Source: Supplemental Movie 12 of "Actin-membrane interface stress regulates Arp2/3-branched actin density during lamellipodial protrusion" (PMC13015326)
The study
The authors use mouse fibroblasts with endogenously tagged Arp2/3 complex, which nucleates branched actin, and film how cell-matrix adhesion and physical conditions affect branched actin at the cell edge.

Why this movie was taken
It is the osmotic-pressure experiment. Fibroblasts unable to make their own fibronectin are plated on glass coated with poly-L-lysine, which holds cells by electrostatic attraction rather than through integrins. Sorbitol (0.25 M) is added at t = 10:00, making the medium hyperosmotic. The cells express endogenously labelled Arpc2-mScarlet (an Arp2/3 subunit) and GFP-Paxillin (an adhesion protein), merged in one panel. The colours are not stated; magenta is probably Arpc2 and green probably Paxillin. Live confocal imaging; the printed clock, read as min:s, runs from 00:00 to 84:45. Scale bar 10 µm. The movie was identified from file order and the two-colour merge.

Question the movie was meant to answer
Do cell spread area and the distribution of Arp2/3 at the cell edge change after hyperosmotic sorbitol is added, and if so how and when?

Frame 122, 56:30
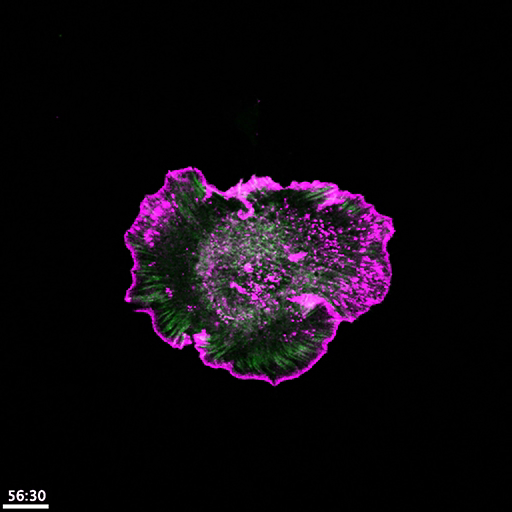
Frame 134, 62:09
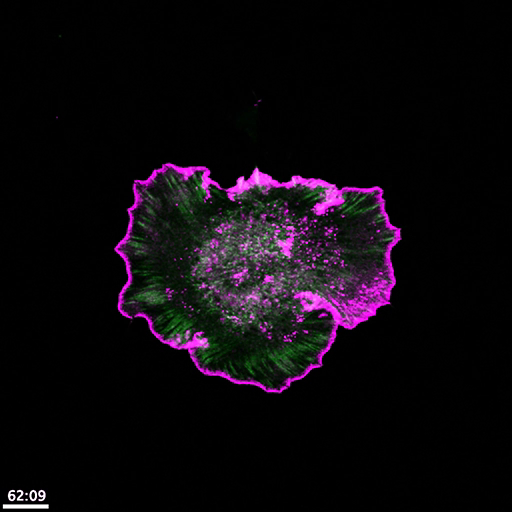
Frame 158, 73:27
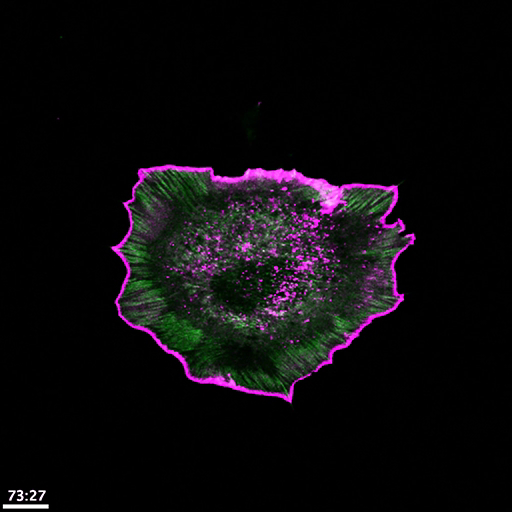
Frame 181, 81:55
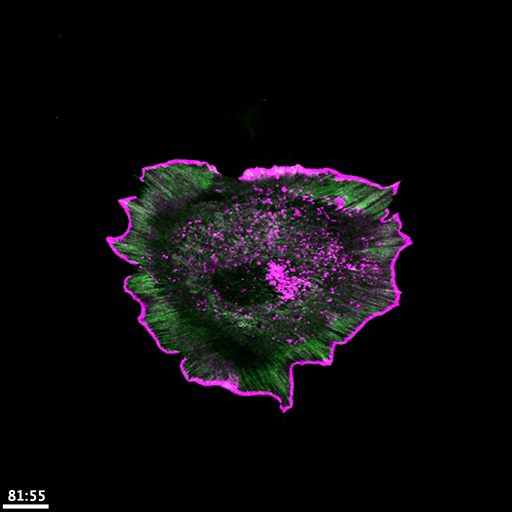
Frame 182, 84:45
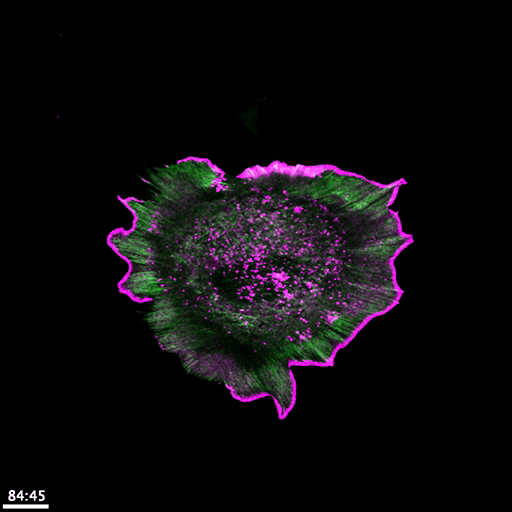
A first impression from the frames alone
Deep Arp2/3 band and dense paxillin arrays occupy different sectors of one cell. Frames: from 56:30 the left and front have a thin Arp2/3 rim backed by radial paxillin streaks. The middle rear keeps a ruffled Arp2/3 band about 3 µm deep, has few streaks directly behind it and gains little area. When the right part of that band disperses around 81:55, paxillin streaks expand there and the edge advances. The rear largely lacked Arp2/3 before sorbitol, so the deep-band state has moved from the flanks and front to the old rear. Because both states share one cytoplasm and one osmolarity, global volume or osmotic pressure alone cannot set band depth late in the movie. Inference: local traction may hold the network flat and narrow, while an unanchored edge folds back into a deep, unproductive band. The authors may already argue for a link between adhesion and band depth. What is new here is the sector-by-sector contrast after osmotic collapse.

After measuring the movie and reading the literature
Ruffled old rear advances without dense adhesion streaks
In the one cell filmed recovering from hyperosmotic sorbitol, the former rear keeps a thick, ruffled branched-actin band while the rest of the edge turns thin, yet over the last half hour this thick edge moves outward at least as far as the thin edge, so it is not a failed protrusion.

The tests that would settle the mechanism, 3D imaging and actin flow, cannot be run on this movie, and all of what follows rests on one cell and one rear sector.

What is seen: late in recovery from sorbitol, the former rear has a deeper Arp2/3 band than the rest of the perimeter in 13 of 13 time points (2.0-2.7 against 1.3-1.6 µm), at three thresholds. Before sorbitol the pattern was reversed. Organised paxillin streaks are sparse directly behind the middle rear. So far the first reader is right.

The functional claim fails. From 56:30 to 84:45 the deep edge moved out 3.75 µm against 2.23 µm elsewhere: slower until 73 min, then gaining 1.9 µm while the thin edge receded slightly. It led in only 6 of 10 single steps, so the claim is about net movement. Debris shows no matching drift. The predicted negative link between streaks and band depth is absent: rank correlations run from -0.24 to +0.38 over 13 time points, and 0 of 4 other movies show it. An earlier angular analysis did give two negative frames. The right segment already had streaks while its band deepened; it thinned at 73-79 min, not 81:55, as its edge advanced 2.2 µm, without a rise in streak contrast.

The better reading, still inference, is that the old rear spreads last and ruffles as it does so, the folded sheet looking like a deep band in projection. Both channels are brighter at the rear edge in 14 of 14 points, as extra thickness predicts, though real paxillin or bleed-through could add to it. Against this, the middle rear advanced 3.8 µm without its band thinning, resolving bands brought no faster advance, and a link between depth and edge concavity held in 7 of 9 early points but reversed in the last 5. I give it about 60%. That one shared osmolarity cannot by itself produce two edge types is reasonable, but it does not point to traction.

The paper shows this cell with its bright rear in Figure 4 Supplement 1D, measures only the largest protrusion away from ruffles and folds, and shows folds by SEM. It also proposes that weak clutching broadens Arp2/3. Ruffles folding back beside adhesion-rich corners are known (PMC3237434), as is local slowing of flow by new adhesions (PMC2535565).

What is left is a caution: band thinning does not describe this cell's whole perimeter, and here a deep ruffled edge still advanced.

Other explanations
(a) Local paxillin-based traction keeps the band narrow and its lack makes a deep unproductive band. Test: negative depth-streak correlation; came out against it. Rho -0.24 to +0.38 over 13 points, none with lower-tail p<0.05 (lowest 0.07, frame 158). Where deep bands resolved, streak contrast fell (5.2 to 4.0). For it: sparse streaks behind the middle rear; in the early angular analysis, paxillin behind the band was lower where the band was deep at frames 152-158 (rho -0.40 and -0.45, p<=0.05), not sustained in the arc-length analysis. About 10%. 
(b) Truly flat, wide network with fast actin flow at the rear: untestable here; the source measured faster flow on poly-L-lysine. About 12%. 
(c) More Rac/WAVE-driven Arp2/3 assembly at the newly active rear: Arpc2 per µm is 1.4-2.1x the rest, but thickness gives the same signal and no Rac marker is present. About 13%. 
(d) Technical cause (drift, repeated frames, threshold, bleed-through): the first three were checked and do not explain the depth contrast; bleed-through into green at the saturated band was not tested and would affect point 5 only. About 5%.

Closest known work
PMC13015326 (source, opened by keyword): same cell; broad band linked to poor clutching between substrates; no sector comparison.
PMC3237434 (opened by keyword), the nearest outside paper: fibroblasts on square islands keep adhesions at corners, ruffle along all edges early, ruffles fold back over the cell, and protrusion then concentrates at corners. Same corner/side contrast and folding; differs in PDGF, patterned fibronectin, and no Arp2/3 depth.
PMC2535565 (opened by keyword): new paxillin adhesions locally slow actin flow, with ruffling at new adhesion sites; uniform flow on poly-L-lysine. No osmotic challenge or Arp2/3 depth.
PMC8266394 (opened by keyword): Cas/BCAR3 adhesion signalling raises ruffling; different system.
PMC3086868 (abstract only): whole-cell adhesion strength and keratocyte shape.
Left as new: only that, in one sorbitol-treated cell, a deep-band ruffled edge out-advanced thin-rimmed edges late on.

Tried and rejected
Angular sectors gave weak, mixed correlations, including two negative frames (152, 158); replaced by contour arc length. The line filter picks out visible corner and flank streaks (map) but also responds to perinuclear texture and ruffle shape. Concavity as the cause of band depth: supported early, reversed from frame 158. Paxillin-streak gain when bands resolve: absent. Faster advance when bands resolve: absent. Depth-advance correlation in the main cell: mixed, -0.26 to +0.53, with two intervals strongly positive (146, 158). Absolute Arpc2 amplitude: rejected because of saturation.

